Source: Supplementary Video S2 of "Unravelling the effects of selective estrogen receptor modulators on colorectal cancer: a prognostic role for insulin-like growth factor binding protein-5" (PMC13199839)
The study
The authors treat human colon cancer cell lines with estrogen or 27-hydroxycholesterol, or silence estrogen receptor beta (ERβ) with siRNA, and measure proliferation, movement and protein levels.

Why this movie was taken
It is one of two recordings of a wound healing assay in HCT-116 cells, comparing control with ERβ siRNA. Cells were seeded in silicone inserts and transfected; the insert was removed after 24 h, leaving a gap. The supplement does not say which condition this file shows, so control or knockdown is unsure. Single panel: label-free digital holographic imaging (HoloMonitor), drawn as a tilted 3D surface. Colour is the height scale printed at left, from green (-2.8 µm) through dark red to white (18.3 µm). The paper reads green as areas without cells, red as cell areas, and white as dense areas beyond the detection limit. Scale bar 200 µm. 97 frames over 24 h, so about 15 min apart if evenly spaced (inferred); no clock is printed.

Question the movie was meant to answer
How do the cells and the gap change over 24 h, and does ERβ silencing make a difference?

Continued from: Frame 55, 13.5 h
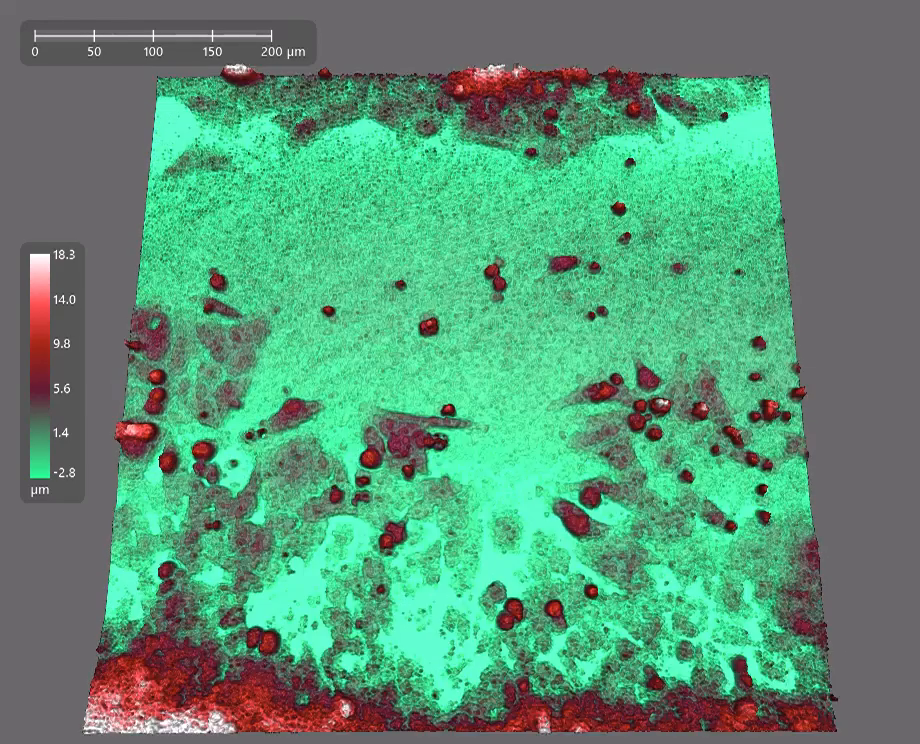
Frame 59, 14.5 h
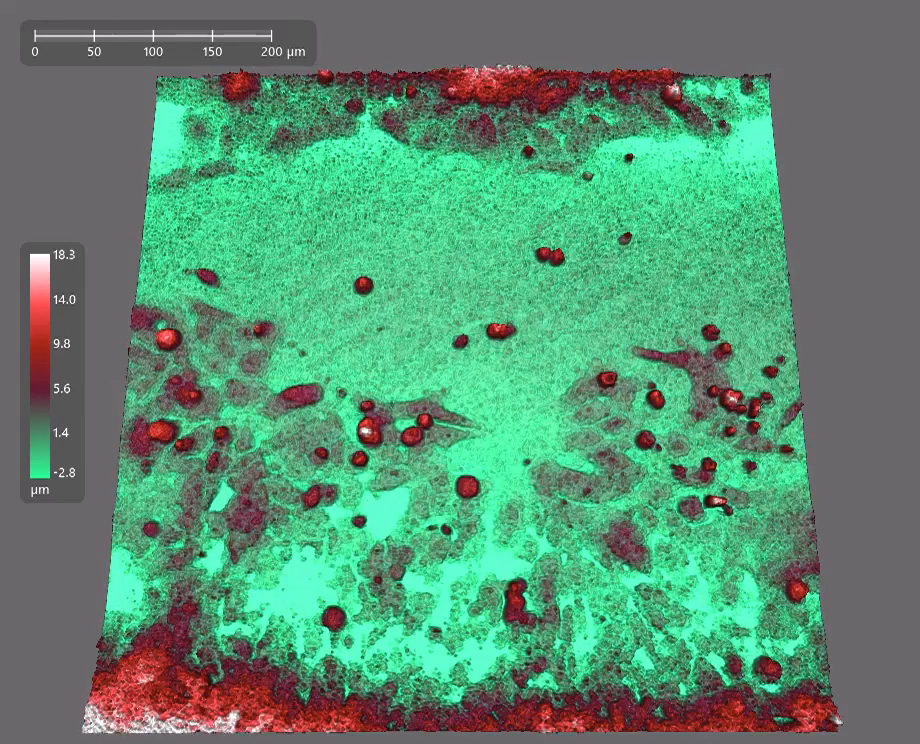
The near sheet advances fastest where it lagged: the wedge of bare substrate between its mid-left lobe and the right group fills from its base, by about 40 µm in an hour, while the left stretches gain roughly 10-40 µm. Cells on both flanks of the wedge spread into it, probably held together by junctions as they do so. On the left, low cells fill the remaining opening between sheet and island, so that reconnection holds. Two tall cells leading the right group sink between 14.0 and 14.5 h into a broad, low lobe, probably through actin-driven spreading and new integrin adhesions. Higher in that group, a thin process about 50 µm long is visible by 14.2 h, pointing into open space; a cell may be extending it, or a retracting cell may be leaving it. The far margin gains little.

In mid-field, the pair that replaced the spindle stretches end to end by 13.8 h with a thin bridge between, as daughters respreading would; by 14.0 h it has left that position, so it was probably weakly attached and displaced. Nearby, a flat, angular cell rounds up by 14.0 h, stays round at 14.2 h, and is a touching pair in the same place by 14.5 h, another well-tracked division.

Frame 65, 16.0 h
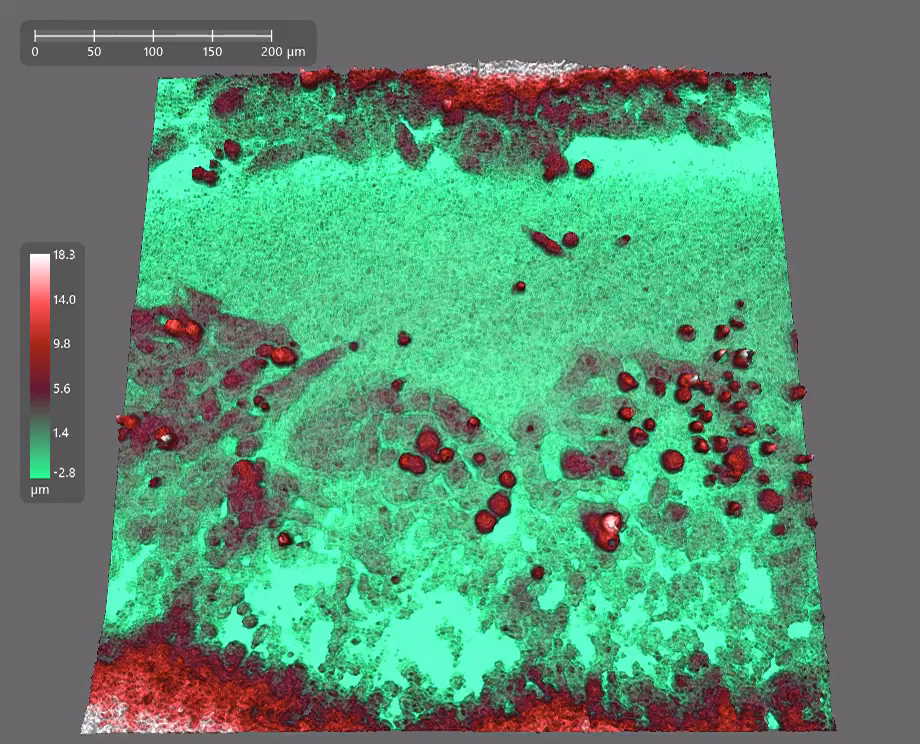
The near sheet is now both spreading and dividing, and the cleft between its mid-left lobe and the right group narrows to a thin strip occupied by a lone flat cell. On the left, the lobe broadens into a smooth, convex front by 15.2 h, probably because outward protrusion is held in line by cell-cell tension. The right group's thin process shortens into a flat cell by 15.0-15.2 h, so any leading role was brief.

Within the sheet, a flat cell rounds up at 15.8 h and is a touching pair in the same place by 16.0 h. This is the clearest division so far. Nearby, an unusually large flat cell becomes a tall sphere by 14.8-15.0 h, then stays three-lobed from 15.2 h. Multipolar mitosis of a polyploid cell is possible, as are overlapping daughters or death with blebbing.

The mid-field pair flattens into a spindle, supporting attached cells. Rounded bodies accumulate over the right group too abruptly for division alone. The far margin advances modestly; the central gap remains open.

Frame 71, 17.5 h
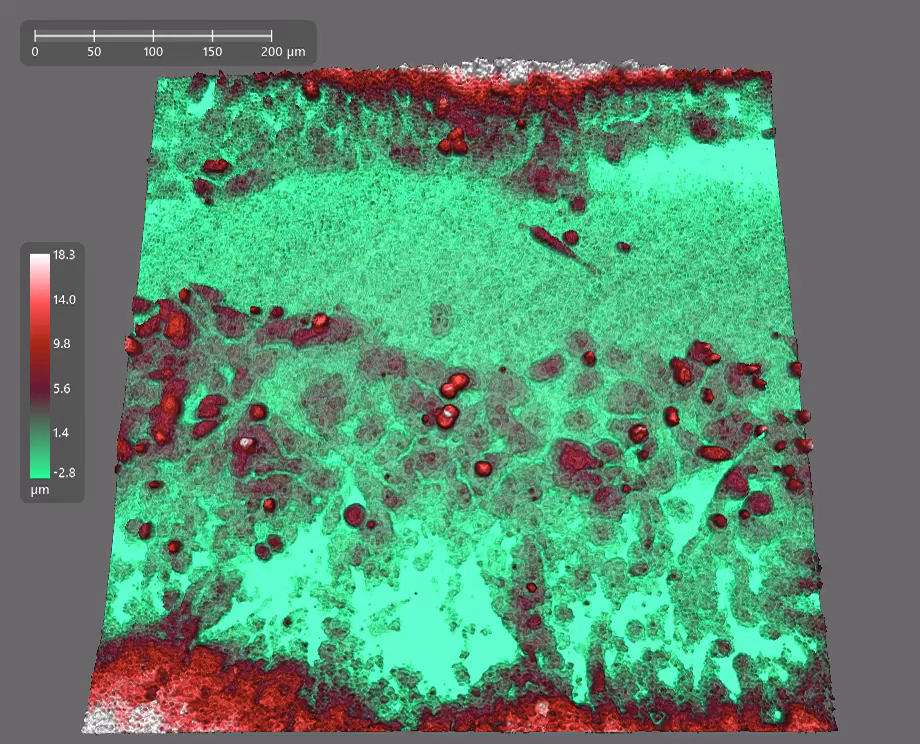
The near sheet is now one continuous front, and new cells add to it as they are born. The mid-left lobe and right group join by 16.8-17.0 h, closing the cleft, and by 17.5 h flat polygonal cells span the join, probably because meeting edges form E-cadherin junctions instead of crawling past each other.

Behind the join, two neighbouring cells round up in turn (by 16.8 and 17.2 h) and both are touching pairs by 17.5 h. To the right, a round cell at 16.5 h is a pair in place by 16.8 h, then flattens into the sheet: mitosis followed by daughter respreading. The three-lobed body also sinks and flattens, so death with blebbing now looks unlikely; abnormal mitosis or overlapping cells remain possible.

A sharp-edged opening enlarges within the right sheet by 17.2-17.5 h, beyond baseline flicker, suggesting traction or retraction there. Many loose bodies over the right group have gone. The mid-field spindle grows a thin process but barely moves. The far margin advances modestly, leaving a narrower but open gap.

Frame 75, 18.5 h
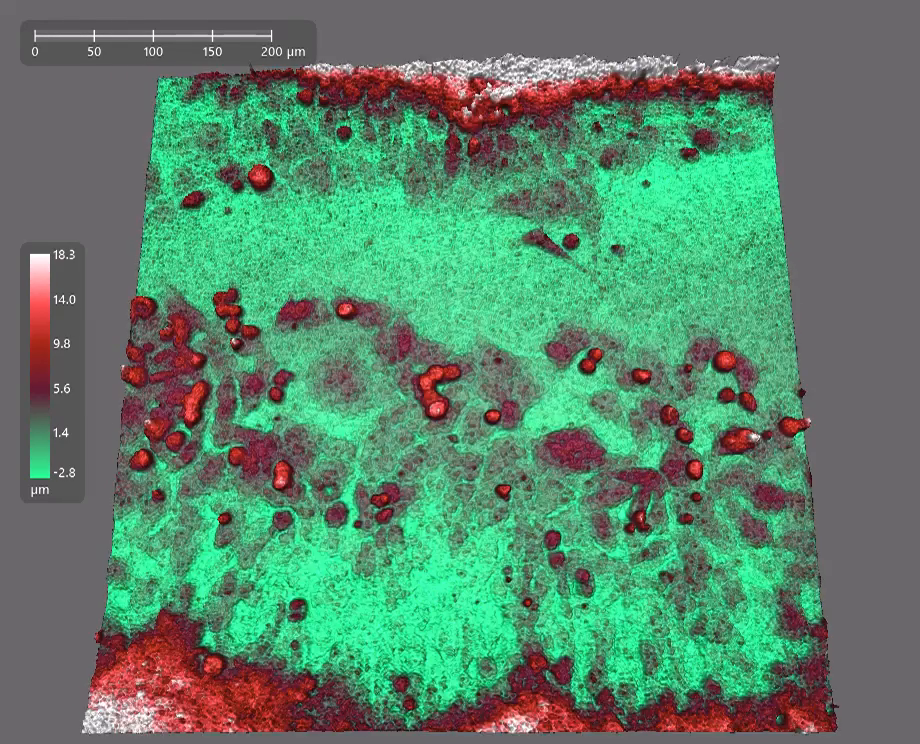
Both sheets now gain ground, and the far one has sped up: its margin advances about 15-25 µm in the hour, against under 10 µm/h over most of the preceding hours, while the near margin gains up to about 30 µm at centre and little at its right end. The bare strip at centre narrows to roughly 100 µm. A flat far-margin lobe approaches the almost stationary spindle.

Division continues within the near sheet. The best sequence is behind the front on the right: a flat cell rounds up by 17.8 h, is a touching pair by 18.0 h and sinks into the sheet by 18.2 h. At the front edge, a round cell at 18.2 h is a pair in place by 18.5 h. The two earlier pairs stay tall and join into an arc, so respreading varies; daughters must rebuild integrin adhesions before flattening.

The sharp-edged opening begins narrowing by 17.8 h and is crossed by elongated cells by 18.0 h. It was a transient break, probably repaired by neighbours extending over it. Another opens beside the large tall cell by 18.0 h and persists. Apparent filling farther back coincides with a baseline shift. Rounded bodies piling up on the left could be mitotic or loose.

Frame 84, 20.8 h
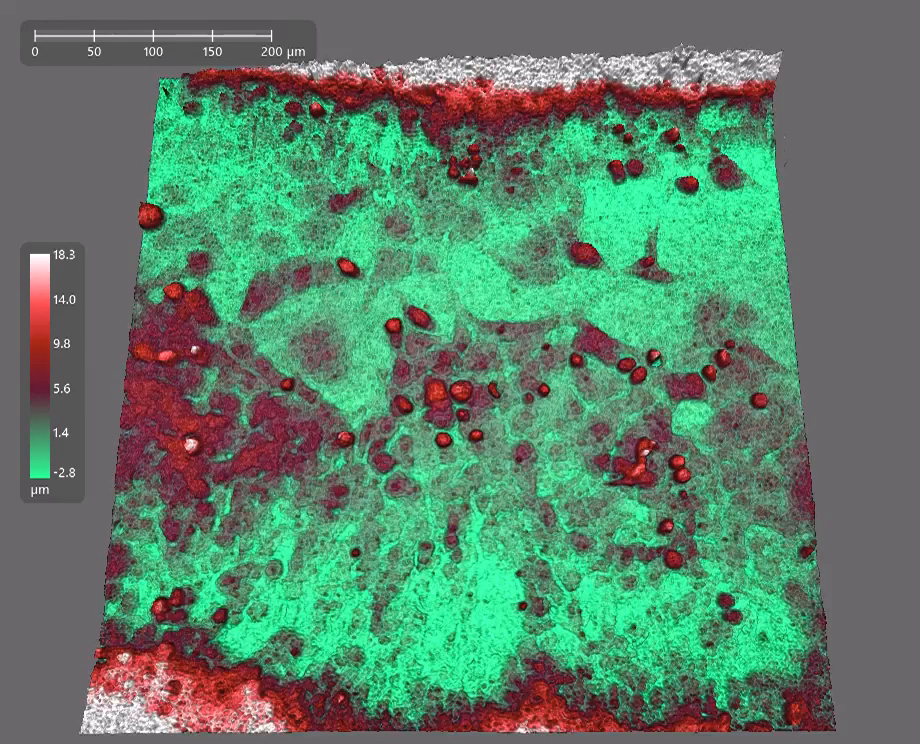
The gap is now closing from both sides: the far sheet pushes out low, spread cells that come up against the near sheet on the left from about 20 h, leaving seams there and a strip about 30 µm wide at the centre, though a broader bare area remains on the right. The far sheet reaches the slow mid-field spindle by 19.2-19.8 h, so that cell is overtaken rather than leading closure.

Division locally opens and then refills the near sheet. Beside the left island, a flat cell rounds up at 19.2 h as a bare patch opens next to it, is a large sphere by 19.5 h and two-lobed by 19.8 h, then flattens as the patch fills. Mitotic rounding probably releases adhesions that respreading daughters rebuild.

Behind the left front, an exceptionally broad, thin cell with a central mound, probably its nucleus, enlarges its lamella; polyploidy is possible. From 20.0 h, a flat crescent-shaped cell lines a concave stretch of the central front, suggesting actomyosin tension along the edge. The left island coalesces into a thicker mass, partly exaggerated by baseline shift.

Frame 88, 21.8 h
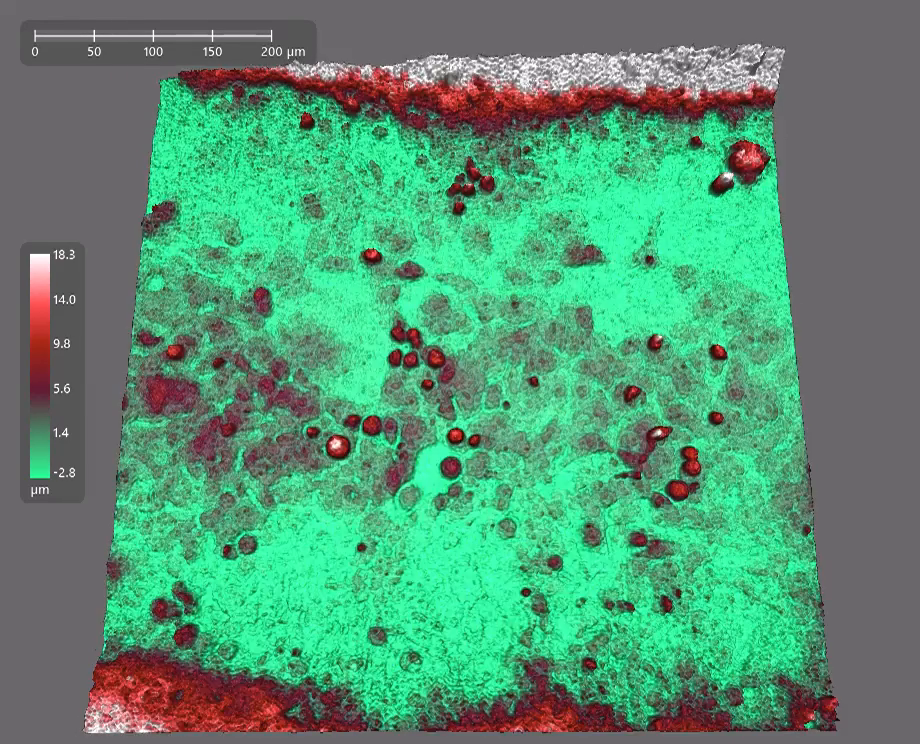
The two sheets now meet at the centre as well as on the left, so closure shifts from advance to joining. The concave stretch of the near front loses its crescent by 21.2 h as low polygonal cells push across it, and by 21.5 h cells from both margins lie almost edge to edge, probably forming E-cadherin contacts. Bare substrate remains mainly on the right, where an isolated triangular cell sinks to a small body but keeps its long, thin process stretched across the opening to 21.8 h, neither advancing nor letting go.

Division continues: behind the right front a round cell at 21.2 h is a touching pair by 21.5 h and indistinct within the sheet by 21.8 h, probably flattened. The opening beside the right front fills by 21.0 h, but by 21.8 h another surrounds a rounded cell mid-sheet, consistent with mitotic release of adhesions.

The left island resolves into lower, separate cells, so its thickening was not lasting; a baseline drop at 21.8 h exaggerates this. A tall mass appears at the far right at 21.0 h, too abruptly for crawling, so it is probably a loose aggregate.

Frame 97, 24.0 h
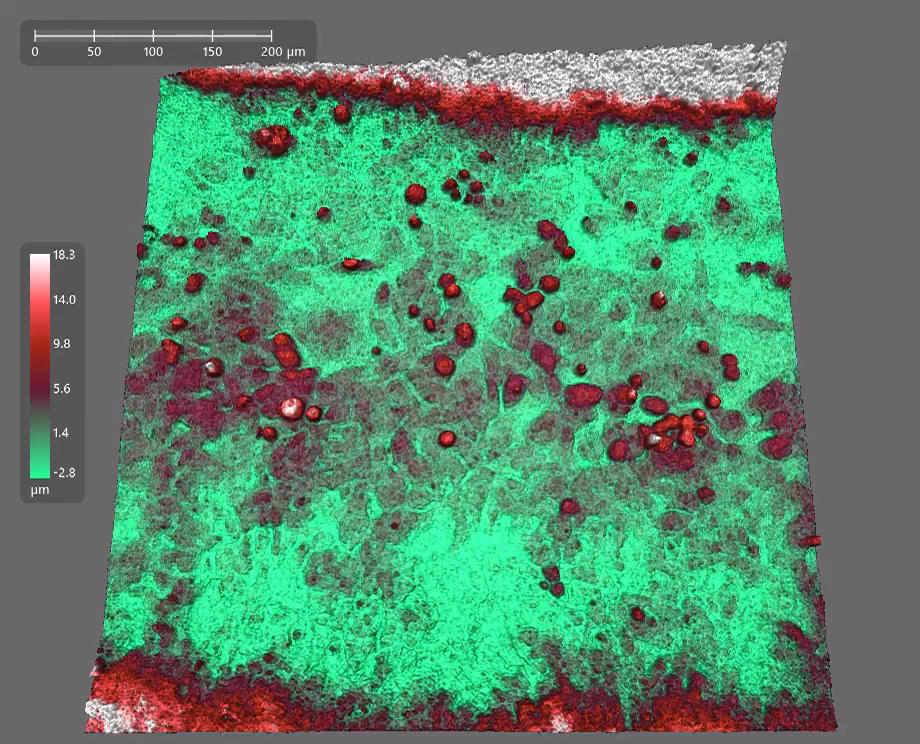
The two sheets are now knitting together, so the gap is largely though not fully closed at 24 h. Flat cells spread into the right-hand bare area, which narrows by 22.5 h and is mostly covered by 23.0-23.5 h, leaving small patches and clefts, chiefly on the right. The central patch beside the broad, thin cell also fills by 23.0 h. Narrow branching seams remain between flat cells, so E-cadherin junctions are probably still incomplete or under tension.

The opening around the mid-sheet rounded cell closes by 22.5 h, when that cell is no longer distinct. Respreading fits, but no daughter pair is visible.

A tall pair on the right stays rounded from 21.8 to 23.5 h, so touching pairs alone are weaker evidence of division than I implied. By 24.0 h many rounded bodies crowd around it, too abruptly for division alone; loose, perhaps dying, cells probably collected there.

Spreading, collective advance and division all contributed to closure, but without the matching recording its rate says nothing about ERβ.

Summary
HCT-116 cells close the gap in three overlapping ways: attached cells flatten, sheets held together by cell-cell junctions advance, and dividing cells add daughters. At 0-1.2 h, loose rounded cells lying in the gap redistribute faster than cells can crawl, so the apparent early corridor is not the wound; the dense layer shows only as a thick mass at the near edge. By 2.8 h most loose cells have gone and the anchored ones begin to spread. The thick mass thins into a low, ragged front, probably as integrin adhesion and actin protrusion overcome cohesion, and from then on the near front advances almost steadily at about 20 µm/h, despite local breaks on the left at about 12 h and a wedge that fills late. A far front enters after about 7.2 h, advances at under 10 µm/h over most of the next hours, and speeds up to about 20 µm/h after 17.5 h. The near sheet absorbs the left island and, by 17.0 h, the right group. The fronts meet on the left from about 20 h and at centre by about 21.2 h, and the gap is largely but incompletely closed at 24 h.

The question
This movie answers the first part largely and the ERβ part not at all. Bare substrate narrows from both sides by spreading and collective advance, with division contributing. At mid-field the strip between the fronts is about 350 µm wide at 12.2 h, 150 µm at 17.5 h and 30 µm at 20.8 h; patches and seams remain at 24.0 h. The 0.0 and 1.2 h frames are poor baselines because loose cells dominate and the true margins lie mostly outside the field. Patches behind the fronts that read as bare may be thin cells lost to a shifting height baseline, so area measurements are uncertain. Among the companion recordings, two close by about 14-15 h and one near 24 h, so each experiment has one faster and one slower recording; but their fronts move at broadly similar speeds, and in the slower ones the margins enter view later, as a wider starting gap or another field position would produce. Condition labels, starting gap widths and replicates are needed before any of this is read as an ERβ effect.

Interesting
First, the front incorporates outlying islands and single cells, and a mid-field spindle is overtaken by about 19.8 h after barely moving. Elongation may not mean effective migration, and islands may serve as footholds. I am confident of the incorporation, less so of its benefit. Tracking labelled cells, with islands removed in some wells, would test it.

Second, rounding cells open local gaps that fill as they flatten, at the left front at 11.8-12.5 h and most clearly beside the left island at 19.2-20.8 h. Mitotic cells are known to disassemble focal adhesions (PMC9106588), so mitosis may temporarily weaken sheet adhesion. Confidence is moderate, because touching pairs can be drifting cells; the most convincing divisions are of isolated anchored cells that turn into a pair in place and then spread end to end, at 2.2-5.8 h, 8.2-10.0 h and 12.8-13.8 h. Imaging histone and paxillin reporters, with and without a mitotic block, would test it.

Third, some cells are exceptionally large: one becomes a three-lobed body at 15.2 h and later flattens, and another spreads very broadly by 20.8 h. Polyploidy with multipolar mitosis is possible, but confidence is low. DNA content, centrosome and spindle staining would test it, comparing transfected with untransfected cells.

